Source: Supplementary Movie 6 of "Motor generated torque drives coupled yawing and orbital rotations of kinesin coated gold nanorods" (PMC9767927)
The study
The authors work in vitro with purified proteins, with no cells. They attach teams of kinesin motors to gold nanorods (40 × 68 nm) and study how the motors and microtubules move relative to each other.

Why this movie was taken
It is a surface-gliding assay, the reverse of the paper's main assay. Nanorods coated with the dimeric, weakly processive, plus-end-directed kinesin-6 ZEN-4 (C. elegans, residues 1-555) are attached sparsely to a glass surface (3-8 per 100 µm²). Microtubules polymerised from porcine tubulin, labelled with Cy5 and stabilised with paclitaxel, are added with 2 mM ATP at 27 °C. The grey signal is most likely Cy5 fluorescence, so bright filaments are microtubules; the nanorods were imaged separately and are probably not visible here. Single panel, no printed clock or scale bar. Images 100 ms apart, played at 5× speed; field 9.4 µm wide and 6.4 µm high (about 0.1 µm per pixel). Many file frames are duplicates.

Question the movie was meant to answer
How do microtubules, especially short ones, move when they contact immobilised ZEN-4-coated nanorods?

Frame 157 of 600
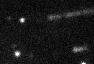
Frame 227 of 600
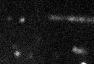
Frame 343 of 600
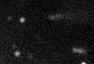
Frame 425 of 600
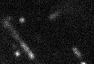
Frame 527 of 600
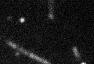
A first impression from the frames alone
One-handed pivoting of the short microtubule about its held end for more than 14 turns. Frames and notes: the filament turns counterclockwise as displayed, about one turn per 3.6-3.8 s, with no sustained reversal. It neither glides nor releases. Known: plus-end-directed motors normally give axial transport, and side-stepping rotates a filament about its long axis, not in the plane of the glass. Inference: the motor team exerts a chiral, in-plane torque while holding one end. Gliding alone does not explain this.

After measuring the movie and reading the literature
Short microtubule spins one way, already reported
One short microtubule held near its end turned steadily in one direction for almost 15 turns in a minute, but the source paper already plots this very filament and reports as many filaments turning the other way, so the motion is real while a fixed handedness is not supported.

What cannot be tested comes first. This is one filament in one movie. There is no control without ATP hydrolysis, polarity is not marked, and no other deposited movie shows the assay. The claim of a fixed handedness was testable from the paper's counts and failed: four filaments turned counterclockwise and four clockwise. Eight filaments exclude only a strong bias.

What is seen: the short microtubule sweeps counterclockwise as displayed through 14.9 turns in 60 s, about 3.8 s per turn, with two stalls and no sustained reversal. About 9% of tracked steps are backward, with one single-frame glitch of 53 degrees. Every frame is a separate exposure. A long microtubule in the same field, also held near its end, wavers and nets a quarter turn, so flow or stage rotation is not the cause.

The joint is not a loose swivel. A free rod of this length should spread its heading at 2-5 rad2/s; the short filament shows at most 0.05, noise included. The same formula applied to the long microtubule predicts 0.016-0.058 and 0.017 is measured, so the test recognises a free pivot. The natural inference is that motors grip and turn the short filament. The needed torque is only a few pN nm. That ATP-driven motors supply it remains an inference.

The source paper already contains the finding. Fig. 6 shows this filament, the nanorod under it and the angle trace with the same stalls. The text explains the lack of gliding by ZEN-4 holding the plus end, added at a reviewer's request. Travelling nanorods also yawed either way. The closest separate paper opened, PMC7876049, shows the same motor orbiting at 0.37 rev/s about the microtubule's long axis; converting that to sweeping would predict one sense.

What is left is small. The filament's line passes about 67 nm to one side of the pivot in all 14 turns, which straight simulated rods do not show. An outward push with that lever arm would turn the filament counterclockwise, and the mirror case clockwise, which could explain the equal split without chirality. Against this, the filament is bowed, also while stalled, and the offset drifts from about -0.5 to -0.75 pixels, so curvature or uneven labelling may contribute. One filament cannot decide it; the sign should be checked in the clockwise filaments.

Conclusion: motion confirmed, already published, fixed chirality unsupported, mechanism untested here.

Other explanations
(1) Authors' model: motors yaw the nanorod relative to the microtubule while ZEN-4 at the plus end stops advance. For: predicts short-axis rotation; nanorods yawed both ways (ZEN-4 5 clockwise : 8 counterclockwise; KIF1A 8:5). Against: no stated cause of a random sense; untested here. About 50%. (2) Off-centre axial push, sense set by side. For: offset present in 14/14 turns of this filament with the sign expected if the minus end leads outward. Against: the filament is bowed, even when stalled, so intrinsic curvature or uneven labelling may make part of the offset; one filament, polarity unmarked. About 15%. (3) Corkscrewing converted to sweeping by rolling on glass. For: beads with the same ZEN-4(1-555) dimer orbit at 0.37 +/- 0.08 rev/s, near 0.25-0.28 turn/s here. Against: should give one sense, not 4:4. About 15%. (4) Second motor patch pushing a pinned filament (spiral gliding). Against: sweeps all headings about one pivot; slight bow seen. About 7%. (5) Flow or stage drift: fixed spot moves about 0.1 px and the long filament does not follow. Under 3%. (6) Brownian swivelling: excluded for this filament by monotonic course and small variance. Under 2%. The percentages are judgements; 1 and 2 are both forms of active motor torque.

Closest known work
Nearest: PMC9767927 (source, opened), the same filament, same trace, same conclusion of unidirectional rotation; left as new are only my variance comparison and the offset measurement, in one filament. PMC7876049 (opened, passages): same dimer, left-handed helical bead motion at 0.37 rev/s; rotation about the microtubule long axis, not in the glass plane. PMC12056559 (opened, passages): simulated filament pinned at one end on a motor bed rotates either way; needs a motor bed and bending. PMC4569553 (opened, passages): long-axis rotation in gliding assays; no end-held in-plane rotation in the passages read. PMC7244531 (search listing only, not opened): kinesin-14 helical sliding.

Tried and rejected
Wrong pivot search, replaced. Duplicate frames: rejected. Image drift: about 0.1 px. Fitting bias or motion blur as the cause of the sideways offset: straight synthetic rods give 0.00-0.01 px and simulated drag bending gives +0.05 px, the opposite sign. Intrinsic bow as a cause: not rejected; bow seen in motion and in stalls. Lengthwise overhang of 2.2 px: not safe, since brightness taper plus a static spot produces up to 1.4 px from nothing. Preferred stall angle: two stalls at different headings, no claim. Net drift of the long microtubule: too small to call driven.

